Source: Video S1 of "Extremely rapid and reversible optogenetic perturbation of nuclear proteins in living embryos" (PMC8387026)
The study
The authors fuse a blue-light-sensitive tag (iLEXY, built on a plant LOV2 domain) to proteins in Drosophila, and test what light does to the tagged proteins. The main test protein is Twist, a transcription factor of the developing mesoderm, tagged at its own gene.

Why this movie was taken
It is part of the live description of how one version of the tag (iLEXYs, LOV2 mutation V416L) behaves. A group of cells in a living stage 10 embryo expressing Twist-mCherry-iLEXYs is filmed by confocal microscopy before and during blue light stimulation. Single panel, grey scale: brightness is mCherry, i.e. tagged Twist. The embryo also carries a nuclear marker (H2B-iRFP670), not shown here. Images are taken every 30 s; between images, cells are left in the dark or scanned with a 458 nm laser. Imaging itself (561 nm for mCherry) does not activate the tag. mCherry is weak and bleaches, and cells can move in depth. Overlay: blue light OFF/ON and time (min:s), 00:00 to 10:30. Scale bar 5 µm.

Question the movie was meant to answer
Does the distribution of tagged Twist within cells change when blue light is applied, and if so, how and how quickly?

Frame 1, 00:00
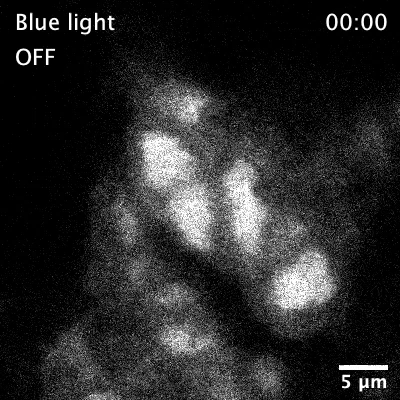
These are mesodermal cells of a stage 10 embryo, and before any blue light they hold most of their tagged Twist in the nucleus. Twist is a bHLH transcription factor that binds DNA to drive mesodermal genes, so it must be imported through the nuclear pores and kept inside to work. Four compact bodies, roughly 7 to 10 µm long, carry strong mCherry, and a smaller fifth lies at the top of the group; their size and shape fit nuclei, although the H2B marker is not shown. The longest is waisted and could be two nuclei touching. The weaker haze around them is probably cytoplasmic Twist plus out-of-focus light. Dimmer nuclei nearby may lie at another depth or contain less Twist, whose levels are known to vary across the mesoderm at this stage. The nearly signal-free cleft probably separates groups of cells.

In LEXY-type tags, darkness keeps a nuclear export signal folded against LOV2. Blue light unfolds the LOV2 helix and exposes that signal to the exportin CRM1 (PMC4748110), while import continues. V416L slows the return of isolated LOV2 to its dark state to a time constant of over an hour, against about a minute for wild type (PMC3867380). The experiment therefore asks whether light-driven export can outpace import and retention of Twist on chromatin. This frame gives the dark baseline: nuclear Twist clearly exceeds cytoplasmic Twist.

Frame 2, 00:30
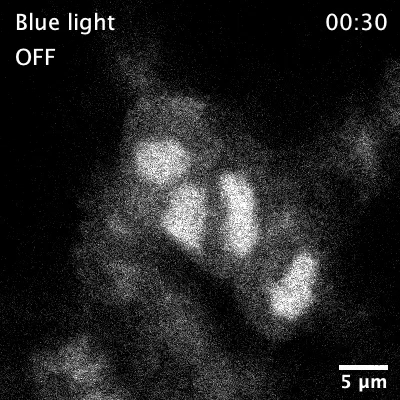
In the dark, the cells keep Twist in their nuclei: after another 30 s, the same four main nuclei still stand at least twice as bright as their surrounding cytoplasm. Import and nuclear retention therefore still outweigh any export, as expected if LOV2 keeps the export signal hidden, and the 561 nm imaging has caused no obvious release.

What changes is which nuclei are seen and how they are cut. The small fifth nucleus at the top of the group has faded to haze, the nucleus nearest the end of the cleft looks narrower, the uppermost of the four is rounder, and several dim nuclei, including those across the cleft, have faded or lost their definition. Mesodermal cells are mobile at this stage, so the cells have probably shifted in depth and the confocal plane now cuts different levels of their nuclei; real nuclear deformation could add to this. Some nuclei are slightly dimmer, but the cytoplasm does not brighten in return, so depth or bleaching explains this better than export. The longest body now has a smooth, continuous outline, which favours one elongated nucleus over two touching.

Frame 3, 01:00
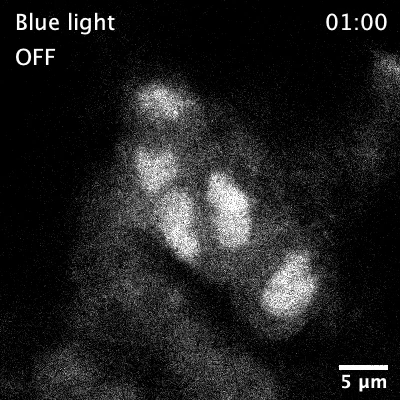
The cells still hold Twist in their nuclei in the dark, while they keep moving relative to the plane of focus. The small fifth nucleus at the top of the group, bright at 00:00 and lost in haze at 00:30, stands out again. A burst of import in one cell is unlikely, because a nucleus at this place has dimmed and brightened within a minute, and the one just below it becomes smaller, dimmer and more irregular over the same interval. Most likely one nucleus moves back into the optical section as its neighbour partly leaves it.

The nucleus at the cleft edge is now longer and narrower, and the one nearest the cleft's end is broader, which fits different levels being cut or some real deformation. The longest body has shortened from about 10 µm at 00:00 to about 8 µm and stays bright along its whole length, without the waist it first showed. One tilting or deforming nucleus is therefore still the simpler reading, though two overlapping nuclei cannot be excluded.

The cytoplasm has not brightened, so there is no sign of export. Single-nucleus brightness is therefore a poor readout here; the contrast between nucleus and cytoplasm is safer.

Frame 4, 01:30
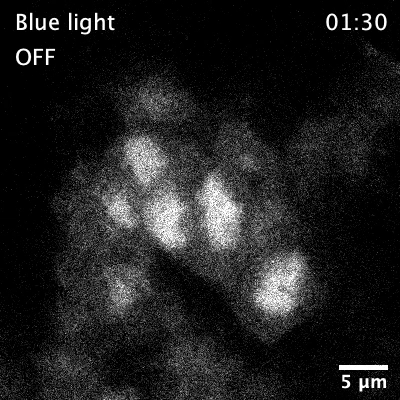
The cells are still in the dark and still keep Twist in their nuclei, while the tissue keeps moving through the optical section. The nucleus at the top of the group, which came back at 01:00, has faded to haze again, and the one below it is compact and sharper. Two other nuclei have sharpened: a small one beside the nucleus at the cleft edge and a dimmer one across the cleft. Nuclei gaining and losing signal side by side, with no blue light, fit cells tilting or shifting in depth better than Twist crossing the pores in opposite directions. Most of the group has also drifted together by about 1 µm.

The top nucleus has now come and gone twice, so it probably lies near the limit of the optical section. The longest body, about 8 µm, is brightest at its middle and tapers at one end. This looks more like one nucleus than two, but without the H2B marker the matter remains open.

Cytoplasm around the brightest nuclei stays dim, so the dark baseline holds, but one nucleus fading alone could not be taken as export.

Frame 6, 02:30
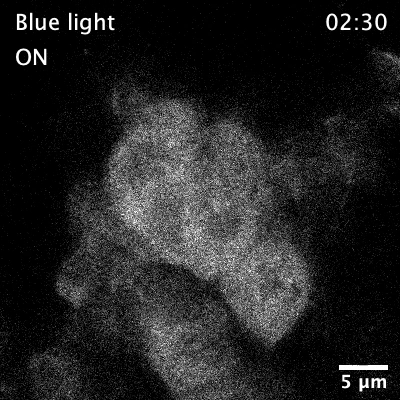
Blue light has driven tagged Twist out of the nuclei and into the cytoplasm. The nuclei were still bright at 02:00, at least twice their cytoplasm, so most of the shift took no more than about 30 s. Every bright nucleus in the group lost its signal together, while the surrounding cytoplasm brightened up to sharp cell edges along the cleft, confirming that the cleft separates cells. The summed signal of the group hardly changes across the switch, as expected if Twist moves rather than disappears. A few nuclear positions now look slightly darker than their surroundings, a hint of reversed contrast. Cytoplasm also brightens across the cleft, though some of that could be cells moving into focus.

Bleaching cannot brighten cytoplasm, and a depth shift would hardly empty all these nuclei just as the light comes on. Most likely the unfolded LOV2 helix exposes the export signal and CRM1 carries Twist out faster than import returns it, though CRM1 is not visible here. In cultured cells the original LEXY tag also exports mCherry with a half-time below one minute (PMC4748110). Such speed suggests that most Twist binds chromatin only briefly, as known for many transcription factors, which stay bound for tens of seconds or less (PMC13651869). Some signal remains at the nuclear positions, but it may be Twist inside or light from cytoplasm above and below.

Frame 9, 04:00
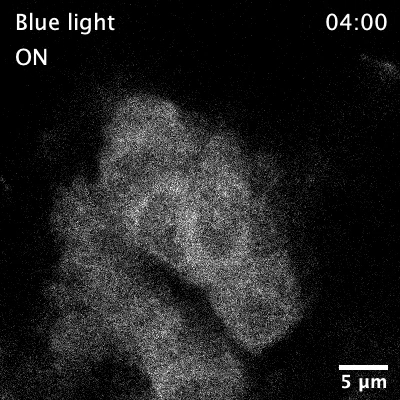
With blue light still on, the cells keep tagged Twist out of their nuclei, and the reversed contrast that was only a hint at 02:30 became plain at 03:00 and is still there. At least two neighbouring nuclei beside the cleft are dim ovals, at roughly two-thirds of the brightness of the brightest cytoplasm beside them, and fainter dim areas mark probable nuclei above them and in the cell at the cleft's end. The cytoplasm of the group as a whole has not brightened further, and the contrast has changed little since 03:00, so most export was probably over by then. The clearer outlines may reflect slight further depletion, or nuclei now cut nearer their middle.

No nucleus regains its Twist, so export, presumably through CRM1, is holding its lead over import. The nuclei may not be empty: the remaining signal could be Twist still entering or bound to chromatin, or light from cytoplasm above and below.

The main group has lost about a fifth of its summed signal since 02:30, which fits bleaching or drift in depth. Signal spreads across the cleft as cells there shift into view, so that gain is not evidence of more export.

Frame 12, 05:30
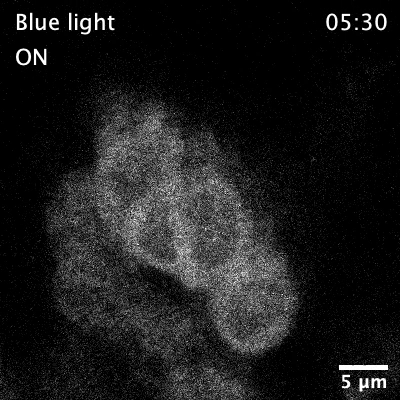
The cells keep tagged Twist out of their nuclei after at least three minutes of blue light, so export and import have probably settled into a balance that favours the cytoplasm. Twist is still crossing the pores in both directions in such a balance, though this movie cannot show that traffic.

The cell at the cleft's end now supports the nucleus I called probable at 04:00: a broad dim centre lies inside a thin brighter rim of cytoplasm. The two nuclei beside the cleft stay dim, separated by a bright band that is probably the cytoplasm of both cells pressed together. The upper nucleus was clearest at 05:00 and has blurred since, which fits drift in depth better than Twist returning.

The end cell also looks rounder. Its retained nuclear outline argues against mitotic rounding, so a changed optical section or real shape change is likelier. Cells across the cleft fade without any nuclei brightening, so they are probably leaving focus, with some bleaching.

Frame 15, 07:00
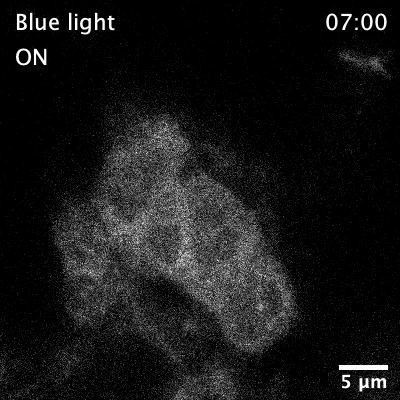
After at least four and a half minutes of blue light, the cells still hold tagged Twist out of their nuclei, so export keeps its lead over import. The nucleus at the cleft edge remains a compact dim oval with brighter cytoplasm around it. Its neighbour was just as distinct at 06:30 and now shows two smaller dim patches with brighter material between them, while the upper nucleus came back as a dim area at 06:00, supporting drift in depth rather than Twist returning. The two patches could be one nucleus cut near its edge, a folded or lobed nucleus, or two nuclei close together. No nucleus brightens above its cytoplasm. Nuclear and cytoplasmic signal seem to fade together, which fits bleaching or drift rather than further export.

The cell at the cleft's end lost its round outline by 06:00, tapered, and is now blunter, which further weakens mitotic rounding. It is probably changing shape or being cut at another level. Its dim centre is less regular and contains a small bright spot, which a single frame cannot assign to any structure. Cells directly across the cleft have faded strongly, while those at its far end stay in view. The cleft looks wider, probably because the cells facing it are leaving focus, though real separation is possible.

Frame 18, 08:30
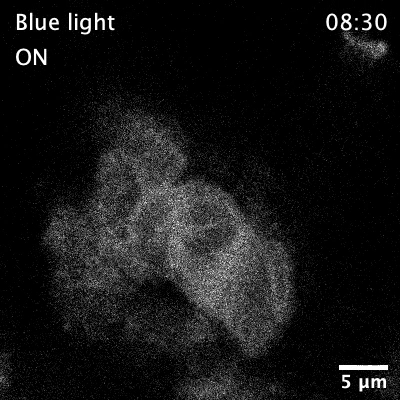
The cells still keep tagged Twist mainly cytoplasmic after at least six minutes of blue light, with no nucleus recovering its dark-state brightness. The clearest case is beside the cleft-edge nucleus: the neighbour that showed two dim patches at 07:00 and 07:30 became a broad dim oval at 08:00 and stays so, framed by brighter cytoplasm. This supports drift in depth, not Twist returning, as the cause of its earlier patchiness.

A faint brighter band crosses this oval at 08:00 and is sharper at 08:30. It may continue the split between the two patches seen since 07:00, so it is probably not a sudden event. It may be cytoplasm between two closely packed nuclei or a fold in one nuclear envelope; chromosomes lined up for division are possible but less likely, and only the H2B marker could decide.

The cleft-edge nucleus narrows and loses its outline, while the cell above it shows a longer dim nucleus, so the cells are still shifting or deforming. In the end cell, bright flecks persisted through 08:00 near the edge of the dim centre, and a thin strip now runs along one side. The 07:00 spot was therefore one of a series, and may be cytoplasm at the nuclear edge.

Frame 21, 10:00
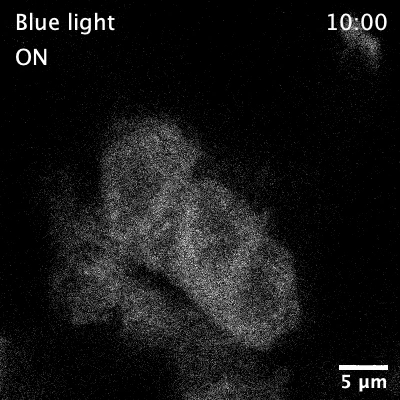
The cells still keep tagged Twist out of their nuclei after at least seven and a half minutes of blue light, so export continues to match or outpace import with no sign of escape. The end cell shows this best: its dim centre becomes a clear oval nucleus inside brighter cytoplasm by 09:30 and is still recognisable now, while the upper cell also keeps a long dim nucleus. A cell across the cleft briefly shows the same dim centre and brighter rim at 09:30, suggesting its Twist is cytoplasmic too.

The end cell has rounded again around its nucleus, so its earlier taper was probably a different optical section or a reversible shape change. The band across its neighbour's nucleus lasts through 09:30 and is now indistinct. No separating chromosomes or cleavage furrow follow, which gives no support to division; overlapping nuclei or a fold remain possible.

Cells across the cleft have returned and the gap has narrowed, making the lasting separation I considered at 07:00 less likely than drift in depth.

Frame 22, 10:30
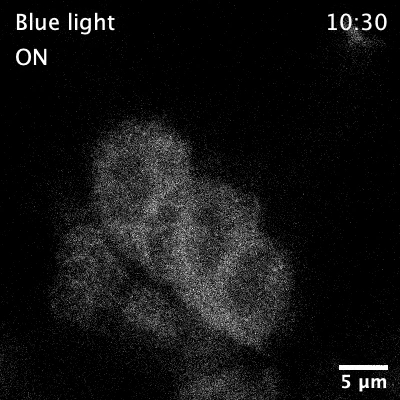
The cells still hold tagged Twist out of their nuclei after at least eight minutes of blue light, and as the movie ends several neighbours show it at once. Dim nuclei lie inside brighter cytoplasm in the end cell, its neighbour and the upper cell. The cleft-edge nucleus, which lost its outline at 08:30, is again partly visible as a narrow, uneven dim area, so drift or deformation, not Twist returning, probably hid it.

The cleft now reaches further at one end, between the main group and the cells across it, but has partly filled in along its middle. Such quick changes fit tissue moving through focus, though small real shifts are possible.

Overall, most nuclear Twist leaves within about 30 s and stays mainly cytoplasmic, probably because CRM1 export keeps outpacing import. V416L LOV2 takes over an hour to relax in isolation (PMC3867380), so once lit, most tags would probably stay open for the rest of this movie even without more light; the frames cannot tell this from repeated activation. With no dark period afterwards, the movie cannot show whether Twist returns, nor whether its target genes respond.

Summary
Twist must be in the nucleus to drive mesodermal genes, and these stage 10 cells keep it there in the dark. From 00:00 to 02:00, the main nuclei stay at least twice as bright as the cytoplasm while other nuclei come and go as tissue moves through the optical section. By 02:30, with blue light on, the bright nuclei have lost their signal together and the cytoplasm has brightened, with little change in the group's summed signal. From other work, light unfolds the LOV2 helix and exposes an export signal to CRM1 (PMC4748110); the movie shows the redistribution, not CRM1 or LOV2. By 03:00 to 04:00 at least two nuclei are plainly darker than their cytoplasm. The cells hold this state to 10:30, when several neighbours show dim nuclei at once. Export probably balances continuing import at a lower nuclear level. V416L LOV2 takes over an hour to relax in isolation (PMC3867380), so lasting export would be expected even if each tag were lit only once. The group's summed signal falls by about half between 02:30 and 10:30, which fits bleaching or drift, though loss of protein is not excluded. Cells keep shifting or changing shape throughout.

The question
Yes: under blue light, tagged Twist changes from mainly nuclear to mainly cytoplasmic. Most of the shift falls between 02:00 and 02:30, and the reversed contrast deepens until about 03:00; with one image every 30 s, the half-time cannot be resolved. The dark baseline (00:00 to 02:00) against 03:00 and 04:00 shows it best, and 08:30 and 10:30 show that it lasts. Cytoplasmic gain alongside nuclear loss argues against bleaching or focus drift alone. The movie answers direction and approximate speed clearly, but the amount only partly, because the nuclear marker is not shown, cells move in depth and mCherry bleaches. It does not test CRM1 dependence, return in darkness or gene response.

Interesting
First, nuclei lose most Twist within about 30 s yet some signal stays at their positions. Most molecules may bind chromatin only briefly, with the remainder bound longer, continually re-imported or merely out-of-focus cytoplasm. I am fairly confident of the fast loss, but not of what remains. Single-molecule tracking, faster imaging and a DNA-binding mutant, with H2B masks in 3D, would test this.

Second, the end cell looks round, tapered, then round again between 05:30 and 10:00 while its Twist is cytoplasmic. Its shape changes may not need nuclear Twist over minutes, but it may simply be cut at different levels; confidence is low. A membrane marker, z-stacks and dark controls would tell.

Third, one dim nucleus appears split, as two dim patches at 07:00 and 07:30 and then by a faint band that is clearest from 08:30 to 09:30. It could be an envelope fold or cytoplasm between overlapping nuclei; division seems unlikely. I am unsure; H2B and lamin imaging in 3D would decide.

